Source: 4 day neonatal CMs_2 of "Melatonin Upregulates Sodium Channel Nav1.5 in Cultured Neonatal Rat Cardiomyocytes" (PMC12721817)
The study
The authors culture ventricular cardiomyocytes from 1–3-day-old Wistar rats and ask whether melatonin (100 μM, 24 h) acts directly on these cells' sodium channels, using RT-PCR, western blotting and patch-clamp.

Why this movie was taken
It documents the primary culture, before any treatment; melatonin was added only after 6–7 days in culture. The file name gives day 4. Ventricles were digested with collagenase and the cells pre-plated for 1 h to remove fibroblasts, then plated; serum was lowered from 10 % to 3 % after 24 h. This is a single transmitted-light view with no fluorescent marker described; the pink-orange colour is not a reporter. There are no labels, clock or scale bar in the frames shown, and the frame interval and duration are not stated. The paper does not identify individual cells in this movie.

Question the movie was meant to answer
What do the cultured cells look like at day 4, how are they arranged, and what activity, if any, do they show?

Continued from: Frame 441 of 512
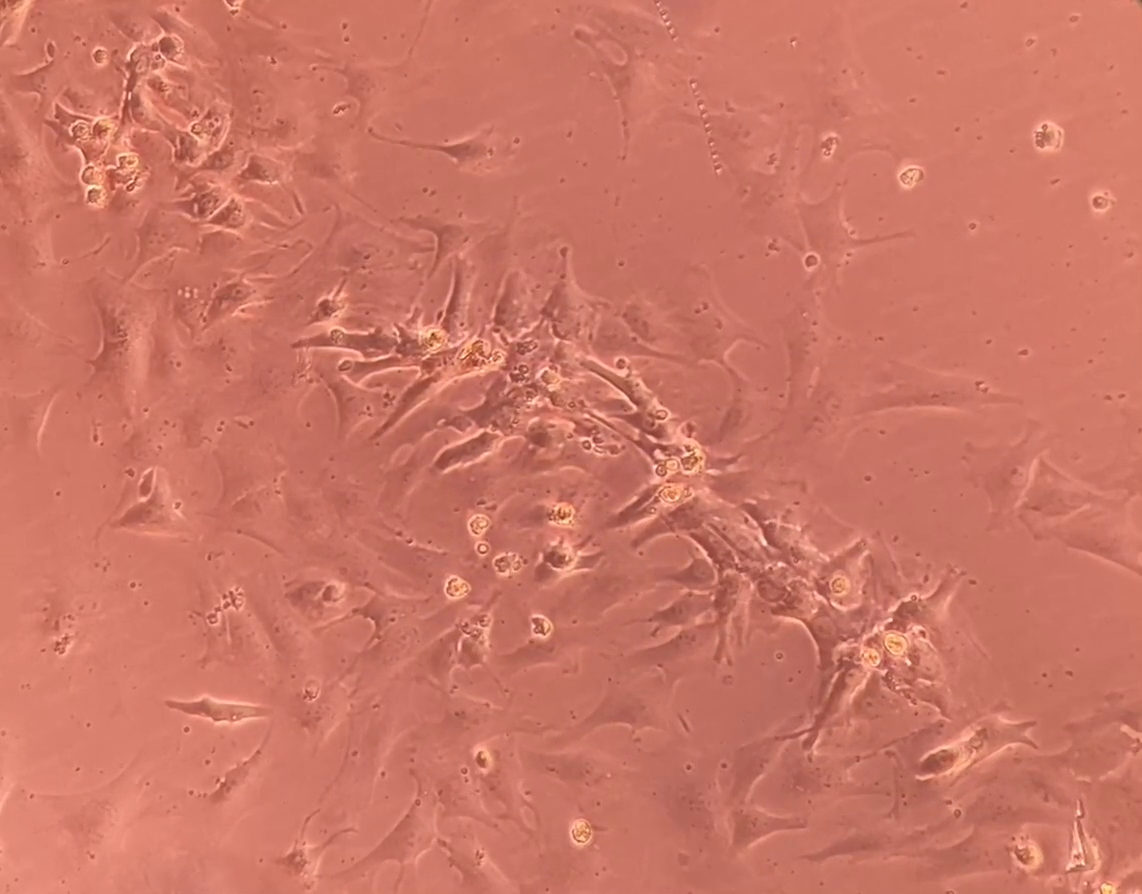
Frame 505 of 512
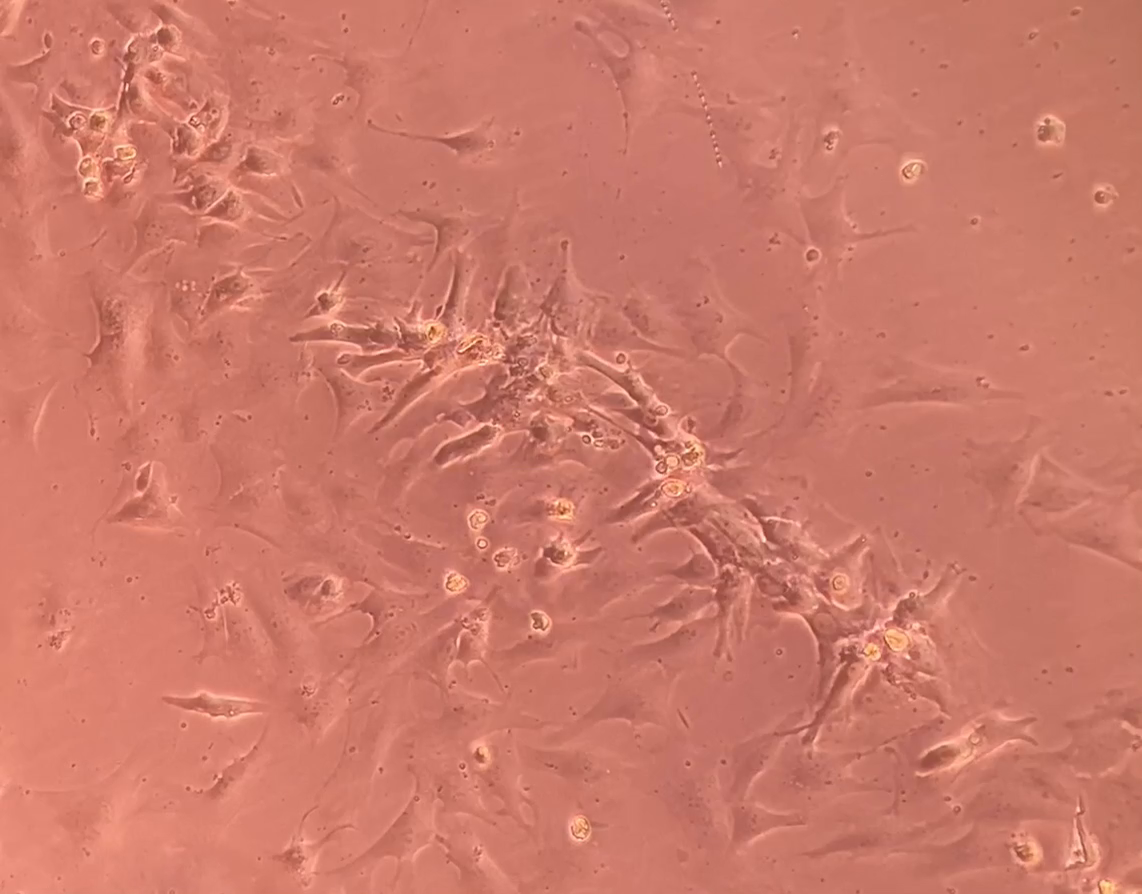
The sequence repeats: the cluster beats, and then the whole cord. The cluster shortens at about frame 463 and has largely lengthened again by frame 500. The cord starts at about frame 481, and its near arm, thick middle, neck, far processes and far knot all reach half-shortening within about a frame of one another. At frame 505 the cord is still fully contracted. The small round bodies on its thick middle change outline and the refractile body is pulled away from the neck, carried by the cells shortening beneath them.

Three cord beats have now begun at about frames 202, 347 and 481, so its intervals are 145 and 134 frames. The cluster's last two intervals were each about 142 frames. The cord's lag behind the cluster, 24 and 26 frames before, is now about 19. A fixed conduction path should give a steadier lag, so the coupling is weak and variable, or the two groups keep separate rhythms of similar period.

The elongated pair beyond the cord's far end moves some 6 frames after the cord. The thin spread cells around the cord keep their edges without visible crawling.

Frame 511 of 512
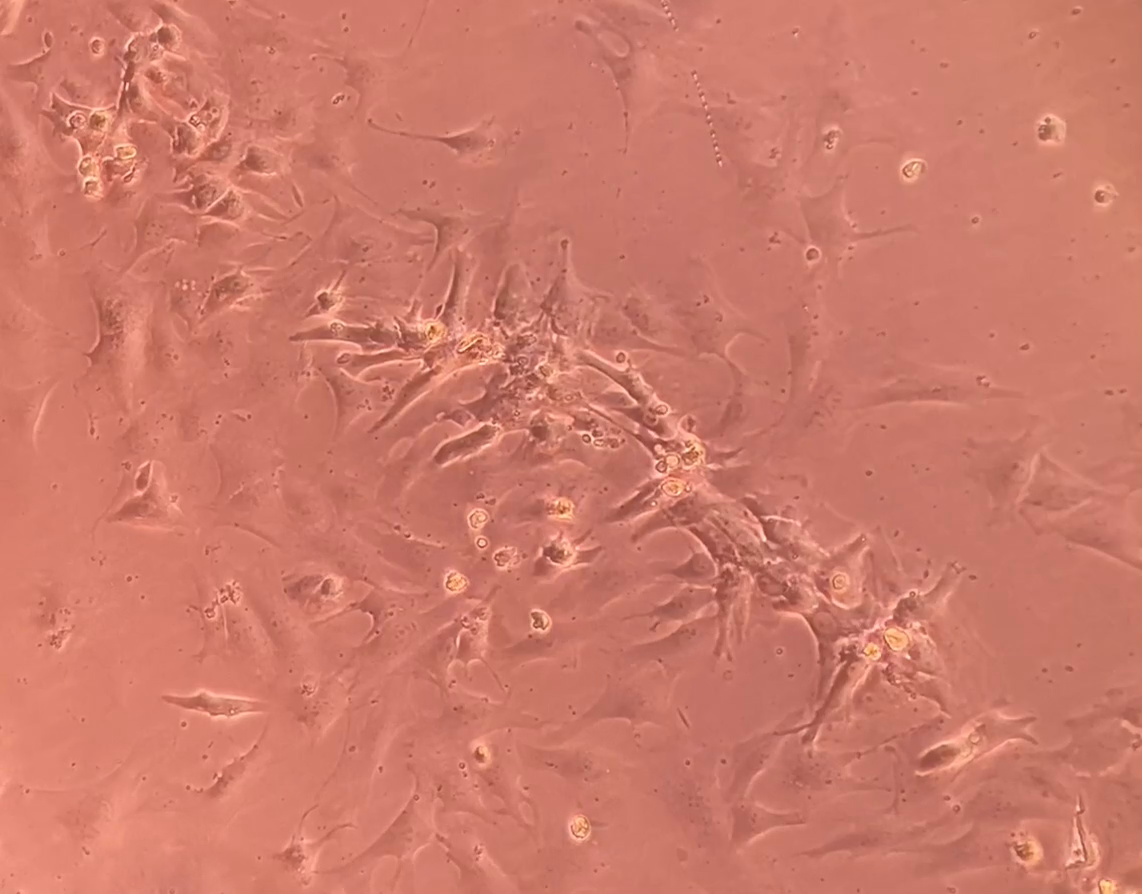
The movie ends with the cord still contracted, not at rest. Over these last frames the thick middle, arms, neck and far knot hold the shortened arrangement reached by frame 490, and they have only begun to ease, by about a tenth of the way back. Such a hold is expected: the two earlier cord beats stayed shortened for about 30 frames after onset before clear lengthening, and this contraction is 30 frames old at frame 511. Calcium is probably still high enough to keep the myofibrils engaged, with removal just starting to win.

The cluster, which contracted first, has already relaxed, so the two groups are again in different phases.

The recording therefore supports a well-attached, mixed culture with spontaneous contraction in at least two groups of myocytes, each synchronous within itself. It does not show voltage or sodium current directly, but repeated, nearly simultaneous shortening of a long strand without any applied stimulus described implies cells that are excitable and coupled.

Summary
Neonatal ventricular cells in such cultures reattach, connect and beat: sodium current drives the upstroke, calcium release shortens the myofibrils, and gap junctions pass the impulse on. Here, from frame 1 to frame 511 (no clock shown), thick granular cells, probably myocytes, formed a branching cord and a smaller cluster among thin, spread cells, many probably fibroblasts. Contacts and outlines persisted, and a slow drift was shared by the whole view. Beneath that drift both groups contracted spontaneously. The cluster was relaxing from a beat at frame 1 and shortened again from about frames 56, 179, 322 and 463. The cord was still until frame 202, then shortened from about frames 202, 347 and 481, with every part from near arm to far end reaching half-shortening within about 2 frames. Displacements were small, up to a few per cent of a cell's length, and reversed fully after the first two cord beats. Shortening took about 9 frames in the cord and lengthening was slower; contractions lasted about 40 frames at half height in the cord and 30 in the cluster. The movie ends with the cord still contracted.

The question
The movie answers it well. The day-4 culture is a stably adherent, subconfluent mixed network: elongated, granular, process-bearing cells crowded into a cord and cluster, spread cells around them, and rounded, probably dead cells on top. Cell identity remains inferred from shape and movement. The activity is spontaneous beating, synchronous within each group but not across the culture. The cord beat at intervals of 145 and 134 frames, the cluster at 123, 142 and 142. Without a known frame interval these cannot be turned into a rate. Electrical activity is not reported. In the day-7 movie from the same paper, a confluent sheet shortens across the whole view at once, which suggests that coupling spreads as the culture fills in, although the two movies need not show the same dish.

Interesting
1. Each cord beat followed a cluster beat, by about 24, 26 and 19 frames, but the cluster's beat at frame 56 had no cord response. Weak, intermittent conduction through the spread cells could explain this: fibroblasts can link cardiomyocyte networks with added delay and occasional loss of synchrony (PMC3123623). The delays measured there are milliseconds per fibroblast, though, probably much shorter than the lag here at ordinary video rates, so two pacemakers of similar period remain possible. I am sure of the order, unsure of the link. A longer recording, voltage imaging and cutting the cells between the groups would test it.

2. A flattened cell and a small triangular cell, both apart from the cluster, usually moved 1 to 4 frames after it. They are probably thin myocytes coupled to it, so spread shape alone does not mark a fibroblast. Passive pulling is the alternative. Troponin, vimentin and connexin-43 staining with calcium imaging would decide.

3. The cluster relaxed near frames 5, 86, 210 and 353, so its cycle lengthened early on and the cord joined in only later. A slowing pacemaker, cooling on the microscope stage or recovery of the cord from a disturbance could be responsible; this is a guess. Recording at controlled temperature for many minutes would test it.

4. A beaded strand lies in two straight, unchanging pieces on open dish near the spread cells and drifts with them. It could be a scratch in the plastic, a fibre, a fragmenting process or a chain-forming contaminant. I am unsure which. Focusing through the dish, membrane and DNA dyes and a microbial culture would distinguish them.

